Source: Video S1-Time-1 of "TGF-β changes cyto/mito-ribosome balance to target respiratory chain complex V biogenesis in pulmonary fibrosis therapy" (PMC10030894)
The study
The authors study pulmonary fibrosis using patient blood, a mouse model and cultured lung cells. In culture, they treat cells with different concentrations of TGF-β1 and examine mitochondrial structure, the respiratory chain complexes and protein synthesis.

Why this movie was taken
It is one of five time-lapse movies (Time-1 to Time-5) that accompany five 3D movies of mitochondria. The cells are most likely A549, a human alveolar epithelial line, treated with TGF-β1 for 48 hours, as in the matching figure. The set probably covers different TGF-β1 concentrations, but the text does not say which one this file shows; it may be the untreated control. Green shows mitochondria; the text does not say what the blue channel marks. Single panel, structured illumination microscopy (OMX, ×60 oil objective in the matching figure). The printed clock runs from 0 to 60 s; the frame interval is not stated. Scale bar 10 µm.

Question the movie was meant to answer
What shapes do the mitochondria have in this condition, and how do they move or change over about a minute?

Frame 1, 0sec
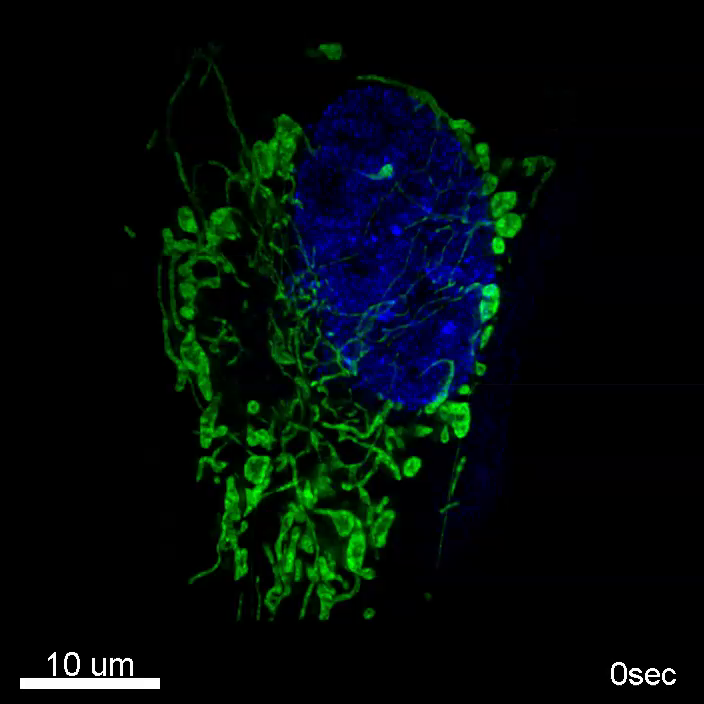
This is a single cultured lung epithelial cell, probably A549, with its mitochondria labelled around a large oval body about 14 by 23 µm. That body is almost certainly the nucleus, as its grainy texture, brighter foci and dark, nucleolus-like gaps suggest a DNA stain. In cells generally, mitochondria make ATP through the respiratory chain and constantly remodel: mitofusins and OPA1 fuse them, DRP1 divides them, and motors carry them along microtubules. TGF-β1 can disturb respiration and this balance, so the movie asks what shapes the organelles hold and how they behave over a minute.

At the start the population is mixed. Fine, branched tubules gather beside the nucleus and cross its outline, presumably running over or under it. Swollen, rounded or sac-like mitochondria, many 1 to 2 µm wide, line the far nuclear edge and the cell's flanks, and mix with tubules below the nucleus. Several have a bright rim and dimmer interior, consistent with swelling or with a tubule curled into a ring. Some sacs taper into thin tubules, so swelling seems local within otherwise connected organelles. The network is therefore neither uniformly tubular nor simply fragmented. This could reflect TGF-β1 stress, but labelling or illumination stress could do the same, and the dose is unknown. One frame cannot show whether fusion, fission or transport is active.

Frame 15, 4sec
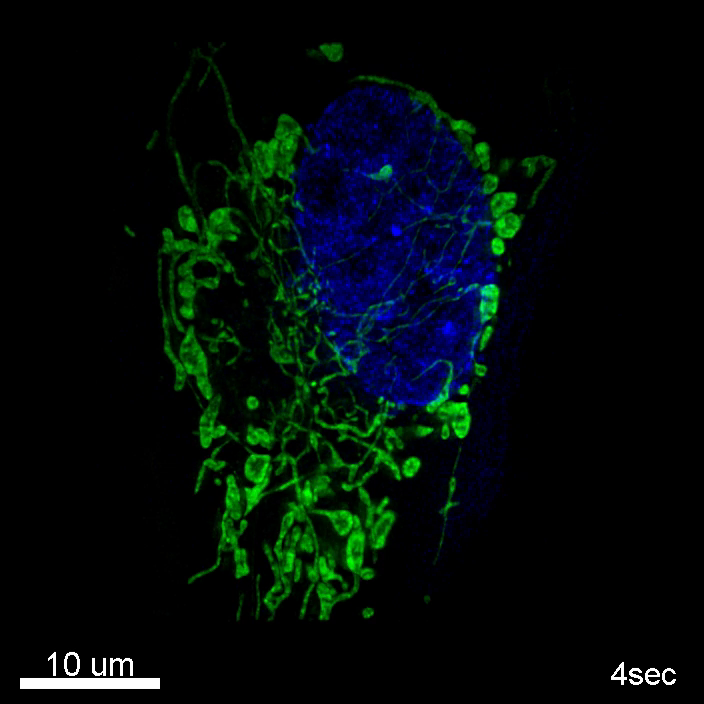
A small mitochondrion is sliding outward beside another one, while the swollen organelles hold their places. On the lower flank, a spindle about 3.5 µm long, with a bulb at its rear, lies alongside a fine, straight mitochondrial thread. In these four seconds the spindle moves about 1.5 µm away from the nucleus (near 0.4 µm/s), but the far end of the thread stays put. Because their outlines are offset and only one of them moves, they are probably separate mitochondria sharing one track. A motor on a microtubule could carry the spindle, though neither is labelled.

Elsewhere the thin parts change most. A fine tubule over the upper nucleus draws its tip back by almost 1 µm, and the free arm of a hooked mitochondrion on the opposite lower flank reaches about as far outward. The sacs along the far nuclear edge keep their size and neighbours, so neither swelling nor shrinkage is evident. The file holds each acquired image for about 2 s, so a step between images does not indicate a sudden cellular response. Apparent new contacts may be overlaps, so fusion and fission remain unproven.

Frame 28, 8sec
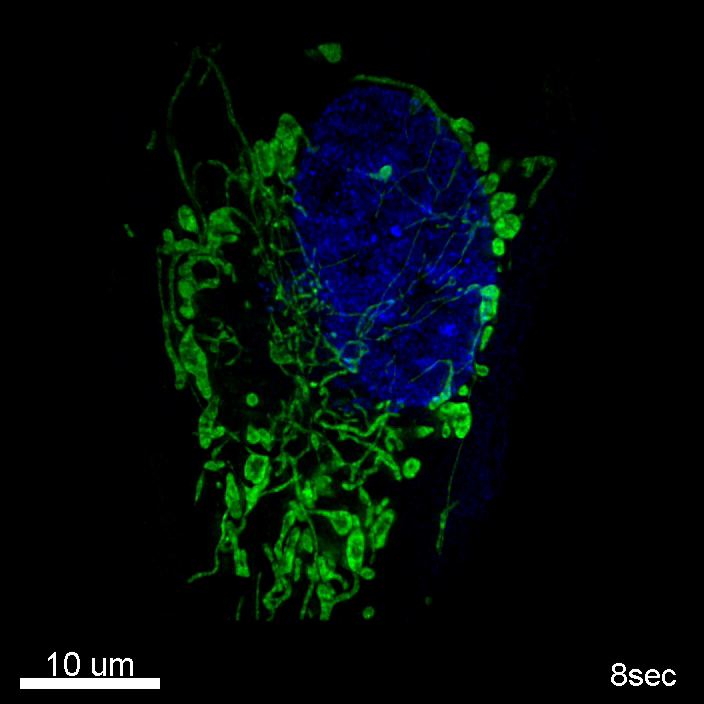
The small mitochondrion on the lower flank speeds up and keeps travelling outward along the thread. It passes a short rod that lies across the track and advances about 2.7 µm, averaging near 0.7 µm/s, which is within the range of microtubule motors. The thread behind it stays in place and its far end does not advance. The spindle moves as one body with its bulb still at the rear, so transport of a whole organelle fits better than material flowing along a single tubule.

On the opposite lower flank, a hooked mitochondrion now appears as two pieces, after its outer arm stretched into a spindle. This is a candidate fission, but a thin or out-of-focus bridge could still join them.

The fine tubules over the nucleus keep almost the same layout and shift only slightly in curvature. The sacs along the nuclear edge hold their size and place, so their swelling is stable over these seconds rather than progressing.

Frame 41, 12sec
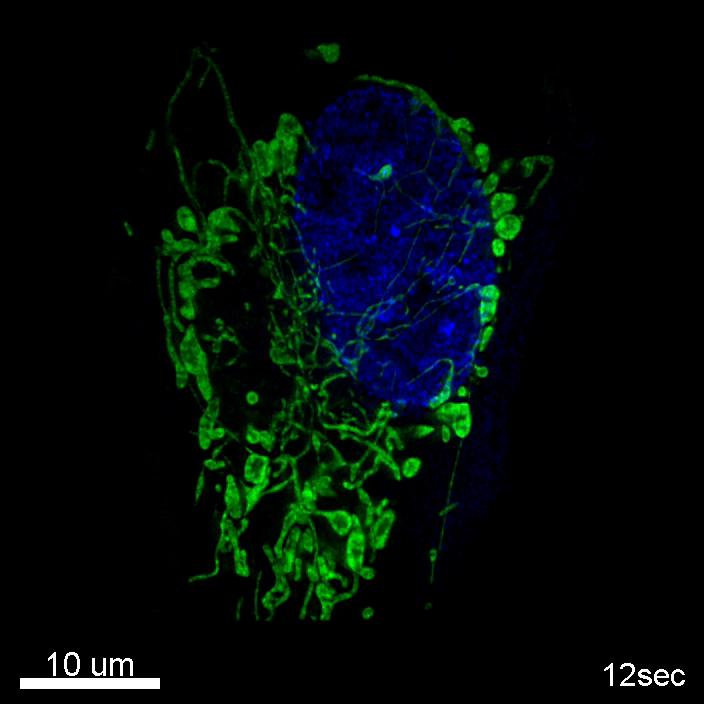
The moving mitochondrion on the lower flank now overtakes the end of the thread. Its bulb travels about 2.5 µm (near 0.6 µm/s), and its thin leading tip reaches almost 2 µm beyond the point where the thread stops. The thread's own end stays visible beside the bulb and has not moved. A body that passes a stationary end is best read as a separate mitochondrion gliding on a track, probably a microtubule, that continues past the thread. Its shape, with a bulb behind and a thin point in front, would suit pulling from the leading end, though no motor is labelled here.

Over the upper nucleus, the fine tubule that had drawn back reaches out again by about 1 µm, so the same tip can reverse direction within seconds. One elongated sac on the far nuclear edge develops a slight waist at the level of a dim band that already crossed it, but a constriction leading to fission is unproven. The other sacs remain stable, so mobility still belongs mainly to small or thin mitochondria.

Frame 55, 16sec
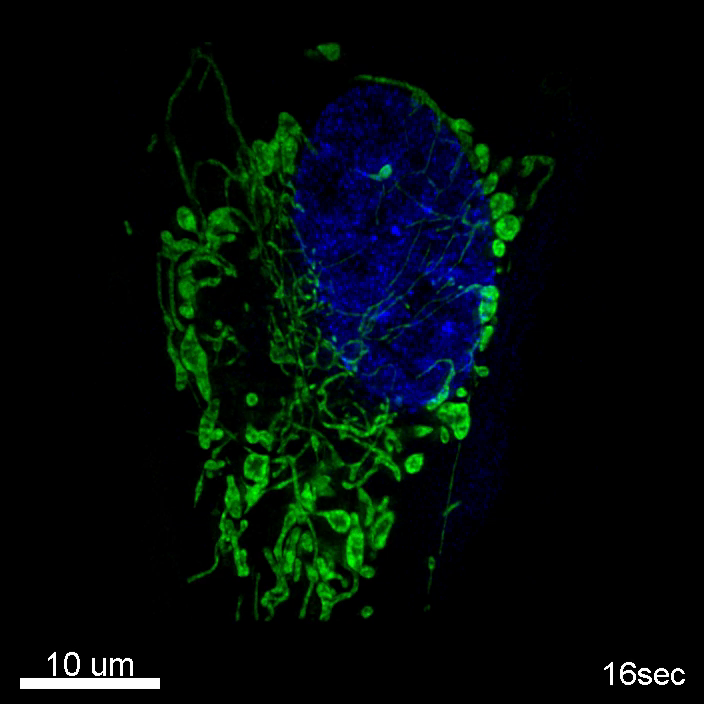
The moving mitochondrion on the lower flank slows sharply: its bulb and its thin leading tip each gain only about half a micrometre (near 0.15 µm/s). A dark gap begins to open behind the bulb, because the thread's end has stayed where it was while the mitochondrion moves on. The slowdown could mean fewer engaged motors or a more crowded path, though neither is measured. A small spot just ahead of the tip has barely moved, and no contact is visible.

Over the nucleus, the thin tubules rearrange a little more. A two-stranded loop narrows, while two rounder loops become clearer at the nuclear margin. Such flexible loops can change by bending, tilting or crossing, so they do not establish fusion or fission. One rounded mitochondrion below the nucleus shifts by a fraction of a micrometre and becomes slightly pointed, showing that swollen organelles are not completely immobile, but the sacs along the far nuclear edge keep their size and place.

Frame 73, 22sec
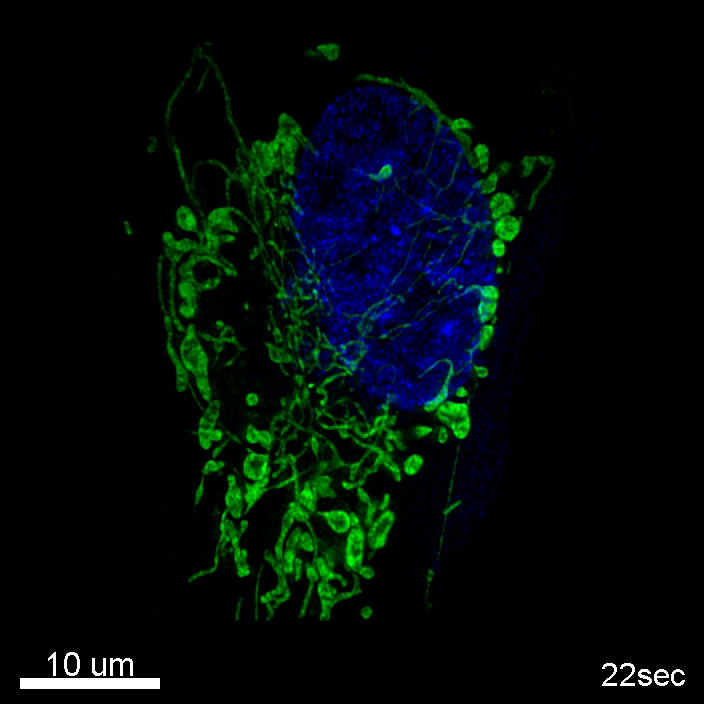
A thin tubule over the nucleus comes apart. Until about 16 s it ran from the perinuclear network to the two-stranded loop; at 18 s a gap appears, and by the end of the interval it is about half a micrometre wide, with a stub left on the loop. This is a candidate fission, or a break under tension, although part of the tubule may have left focus. Close by, a small bright mitochondrial particle travels almost 1 µm to the edge of the ring-shaped loop at the nuclear margin. Both rounder loops keep their outlines.

The moving mitochondrion on the lower flank creeps about 1 µm farther (near 0.2 µm/s). Its leading tip nearly reaches the small spot ahead, but contact cannot be told from overlap. The fine tubule over the upper nucleus keeps drawing back, by almost another micrometre.

The squarish swollen mitochondrion below the nucleus starts to become rounder late in the interval without clearly enlarging. Relaxed pull from attached tubules or the cytoskeleton could do this, so it need not mean more swelling. The sacs along the far nuclear edge remain stable.

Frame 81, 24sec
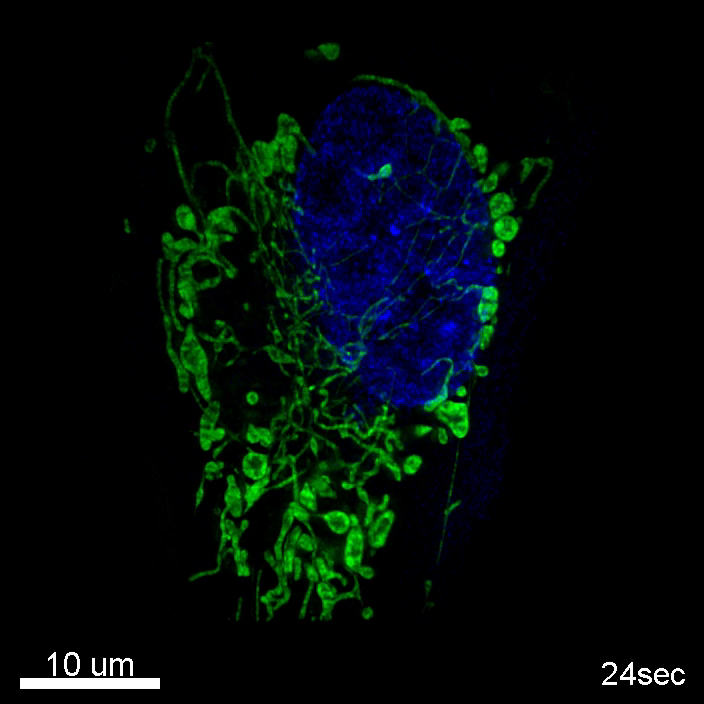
The thin network over the upper nucleus begins to come loose. A three-way junction there had one arm running up to the tubule on the upper far nuclear edge; at 24 s that arm ends in a free tip just short of it, while its other two arms stay attached. Detachment of an end, fission at the contact point or tilting out of focus could each explain this, so a cut is not proven.

At the nuclear margin, the small bright particle now lies inside the outline of the ring-shaped loop instead of on its edge. It may be a small mitochondrion passing above or below the ring. The ring keeps its shape, as does the loop beside it.

The moving mitochondrion on the lower flank slides roughly another half micrometre outward, and its front lies at or beside the small spot. The gap behind it widens because the thread's end still does not follow. The squarish sac below the nucleus completes its rounding. The sacs along the nuclear edge hold their size and place, so their swelling remains stable.

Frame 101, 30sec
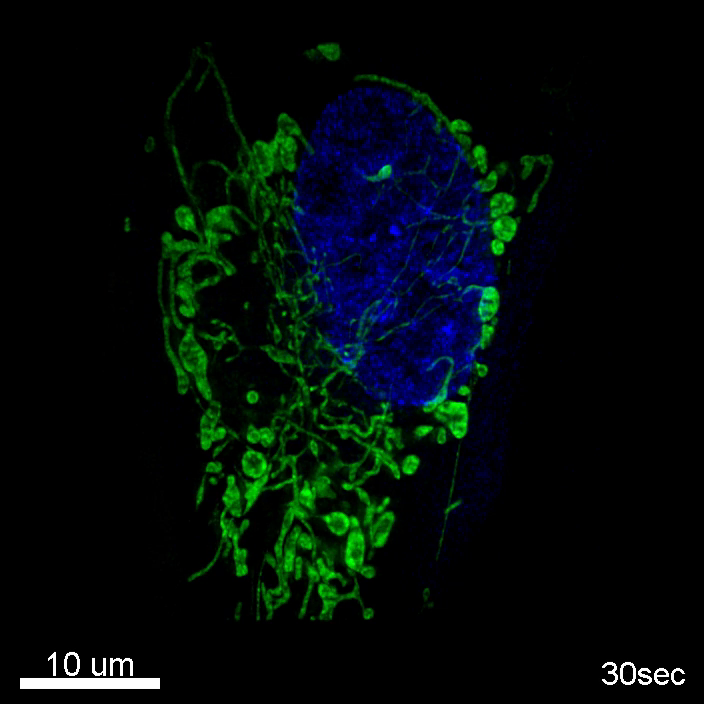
The thin network over the upper nucleus keeps coming apart. The freed arm of the three-way junction draws back almost 1 µm, and by about 28 to 30 s a second arm separates from the long diagonal tubule, so the fragment now hangs from its far-edge side. Recoil of a free end fits a tubule that had been under tension, and fission could have freed it, but detachment without membrane cutting would look the same.

Below the nucleus, the broad stalk that joins a pear-shaped sac to a branched hub is thinning, and the sac is rounding up. In other cells, a thin tubule drawn from a mitochondrial body can disconnect under tension [PMC10998583]; here a faint bridge remains.

The moving mitochondrion on the lower flank gains less than 1 µm and comes to rest against or over the spot ahead. The 2 µm gap behind it is open track, because the thread still ends where it did at the start.

On the far nuclear edge, the tall sac has a smoother outline, but a dim band still crosses it, so no merging is shown. The tubule leading from it onto the nucleus kinks sharply. Most other sacs hold their size and place.

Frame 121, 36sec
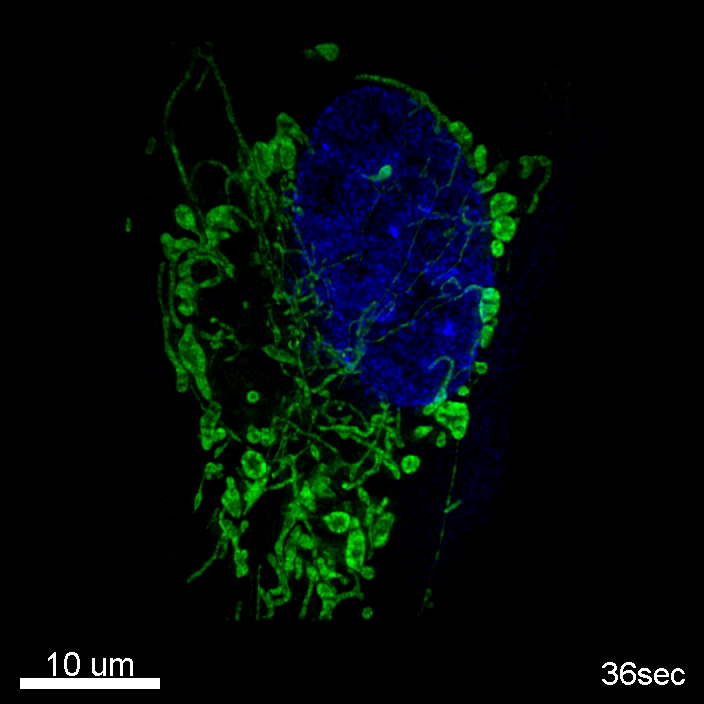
Two thin mitochondrial tubules are now growing at their tips. On the lower flank, the thread that had kept still lengthens about 1.7 µm toward the stalled mitochondrion (near 0.3 µm/s), and small swellings slide outward along it at about 0.15 µm/s. Over the upper nucleus, the fine tubule below the bulb-shaped mitochondrion extends almost 2 µm at a similar rate. In other cells, kinesin-1 (KIF5B) extends and retracts thin mitochondrial tubules along microtubules in this way [PMC7478960], though no motor is labelled here. The stalled mitochondrion itself moves only about 0.3 µm.

The freed fragment over the upper nucleus folds its two loose arms together. Below the nucleus, the stalk of the pear-shaped sac fades to near the detection limit as the sac becomes rounder, a candidate fission with a possible hidden bridge.

On the upper far edge of the nucleus, two small stacked mitochondria become one larger oval body from about 34 s. This is a candidate fusion, but sliding or tilting could hide the boundary. The kinked tubule from the tall sac straightens again, so it bends reversibly, while most swollen mitochondria keep their size and place.

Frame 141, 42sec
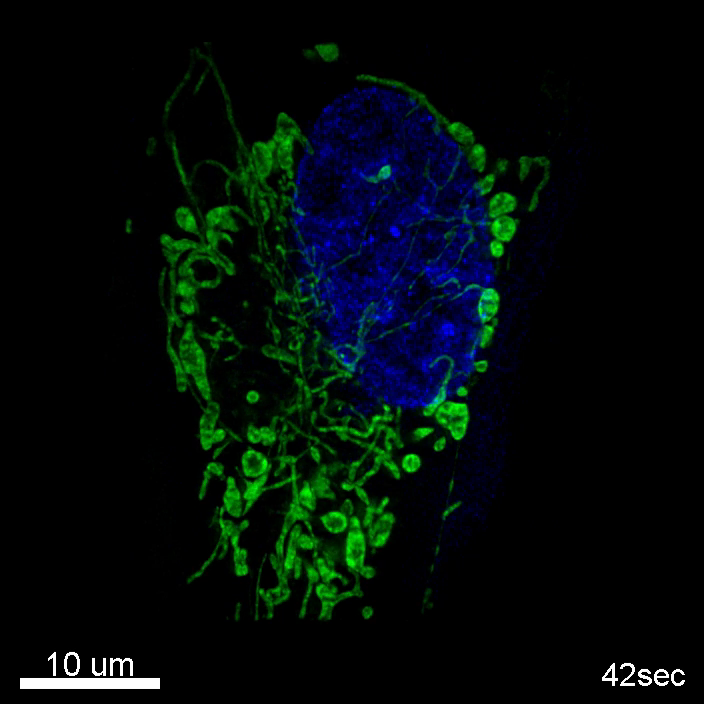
The growing tubules reach other mitochondria. Over the upper nucleus, the fine tubule gains more than another micrometre and its tip meets the end of a thread from the nuclear margin at about 38 to 40 s, forming a continuous diagonal. On the lower flank, the thread reaches the stalled mitochondrion at about the same time, while its swellings keep sliding outward near 0.15 µm/s and the rod's outer end starts to shift with them. In other cells, such tubules fuse with their targets to build the network [PMC7478960]; here contact is visible, but shared membrane or contents are not.

The freed fragment over the upper nucleus reopens and, with the tubule that leads to the far edge, makes a clear Y by about 40 s.

On the flank opposite the moving mitochondrion, a spindle-shaped mitochondrion shifts almost 1 µm toward its neighbour by about 39 s, and the two look like one hook again. If this is the hook I flagged at 8 s as a candidate fission, a hidden bridge or reversible separation now fits better.

The sacs along the far nuclear edge mostly keep their shape, so swelling is not progressing.

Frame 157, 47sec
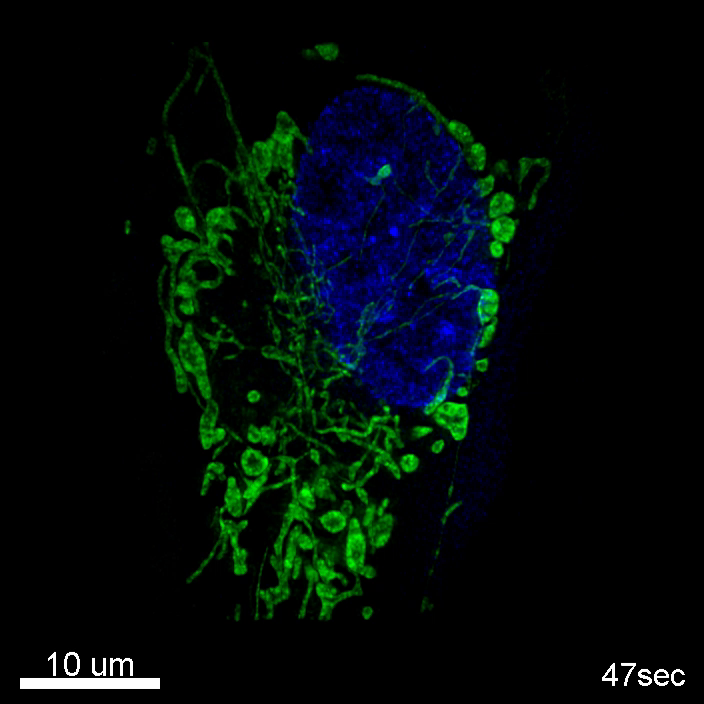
The new contacts hold unevenly. The diagonal over the upper nucleus, made when two tips met, is already faint on its margin side by about 46 s, so the contact looks temporary. In HeLa cells and fibroblasts, brief fusion followed by fission (kiss and run) is common [PMC3359327], but touching and letting go without fusion would look the same here. The Y on the upper nucleus persists. At the nuclear margin, a short tubule below the ring-shaped loop loses its link to the neighbouring network at about 44 s, by detaching or leaving focus.

On the lower flank, the thread still reaches toward the stalled mitochondrion. Its swellings slide a further 0.2 to 0.3 µm outward, and the rod's outer end is drawn the same way, as if both feel a pull along the track. The stalled mitochondrion moves by about half a micrometre and becomes smaller and dimmer, so it may be breaking up or leaving focus.

Most sacs keep their size and place, so the swelling is neither progressing nor clearly resolving.

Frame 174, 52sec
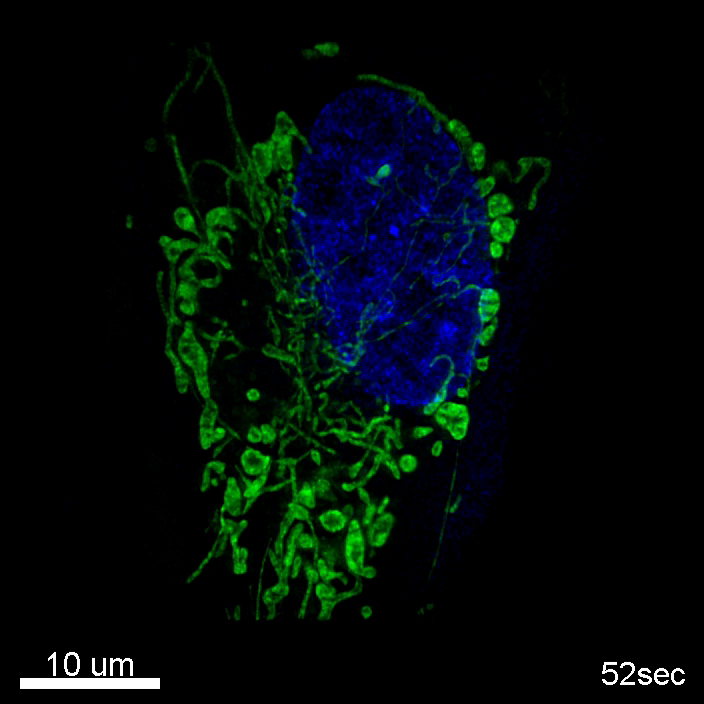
The thread on the lower flank lets go and relaxes. At about 48 s a gap of more than 1 µm separates its end from the stalled mitochondrion, its sharp swellings smooth out, and the thickenings that remain lie up to 1 µm nearer the nucleus. In the same step the rod's outer end springs back and the rod shortens from roughly 2 to 1 µm. Several structures recoiling together suggests that a pull along the track was released. In other cells, beading of a mitochondrial tubule is often reversible [PMC13627768], and tension is one proposed cause. The stalled mitochondrion breaks into faint specks, by fragmenting or leaving focus.

Over the upper nucleus, the two tips that had met now part visibly, so that connection did not last. The Y loses definition as one arm shortens or curls. Beyond the far nuclear edge, a folded mitochondrion opens toward its neighbour, though their apparent contact does not prove fusion. Most sacs remain stable.

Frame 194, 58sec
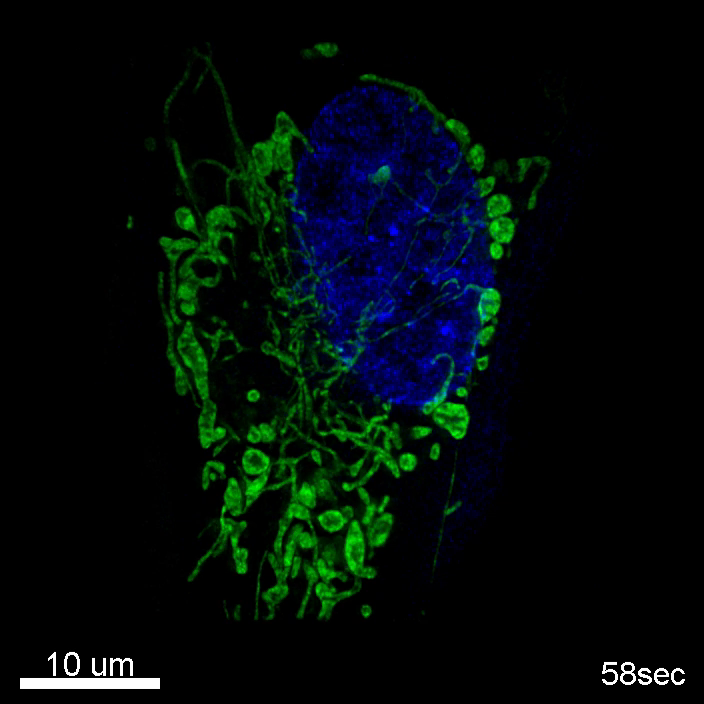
The thin tubules over the nucleus keep flexing and drawing back, while the swollen mitochondria change shape only slightly. The fine tubule over the upper nucleus retracts almost 1 µm from the place where it had met the margin thread, and the bulb-shaped mitochondrion above it broadens and dims, by spreading, rotating or shifting in focus. Near 54 s the tubule looks separate from the bulb, but by 58 s two fine legs join them again. The nearby Y is distinct again by about 56 s, so its loss at 52 s was probably bending or focus rather than fission. Closer to the far edge, a curled strand swings alongside a long thread; fusion is not shown. The small particle shifts a little within the ring-shaped loop, which stays closed.

On the lower flank, the thread holds its length, and the specks beyond it have nearly gone. The short rod has tilted and abuts the thread like a side branch. Below the nucleus, the sac that was pear-shaped is now lemon-shaped without clearly enlarging, with one point toward its former stalk, suggesting a pliable, swollen organelle under local pull.

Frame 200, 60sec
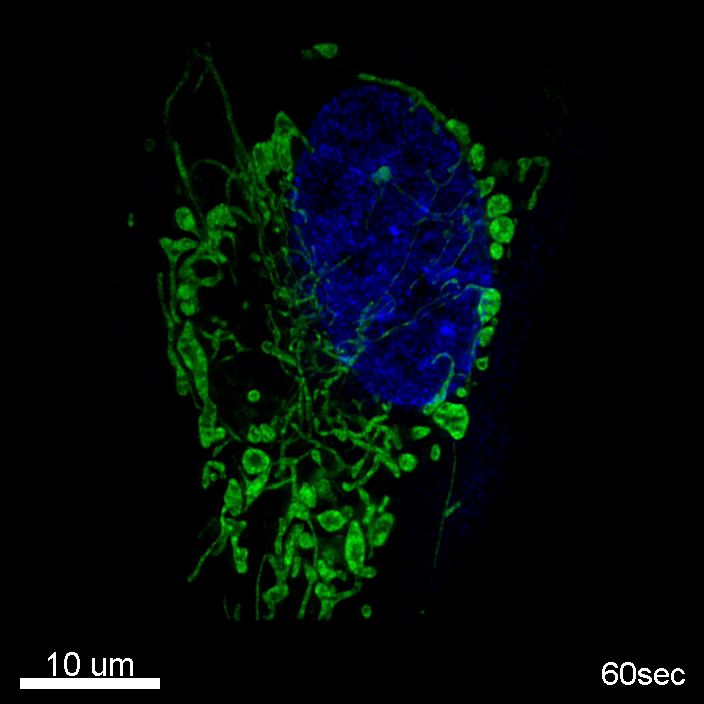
The thin tubules are still flexing as the clock reaches 60 s. On the lower flank, the continuous part of the thread now ends about 1 µm nearer the nucleus, but a faint dot remains where its tip was, so thinning or dimming of the end fits at least as well as retraction. The abutting rod stays put. On the upper nucleus, the fine tubule draws back another half micrometre and still hangs from the bulb by two fine legs. The Y and the lemon-shaped sac persist, and the sac's point lies closer to the hub from which its stalk had thinned.

Over the minute, this cell kept swollen sacs alongside fine, branched tubules. The sacs mostly held position and size, while the thin tubules grew, retracted, met and parted within seconds, and one small mitochondrion was carried about 10 µm. Mitochondrial movement was therefore preserved despite the swelling. Candidate fusions and fissions occurred, but none is established, and without a matched control the shapes cannot be assigned to TGF-β1.

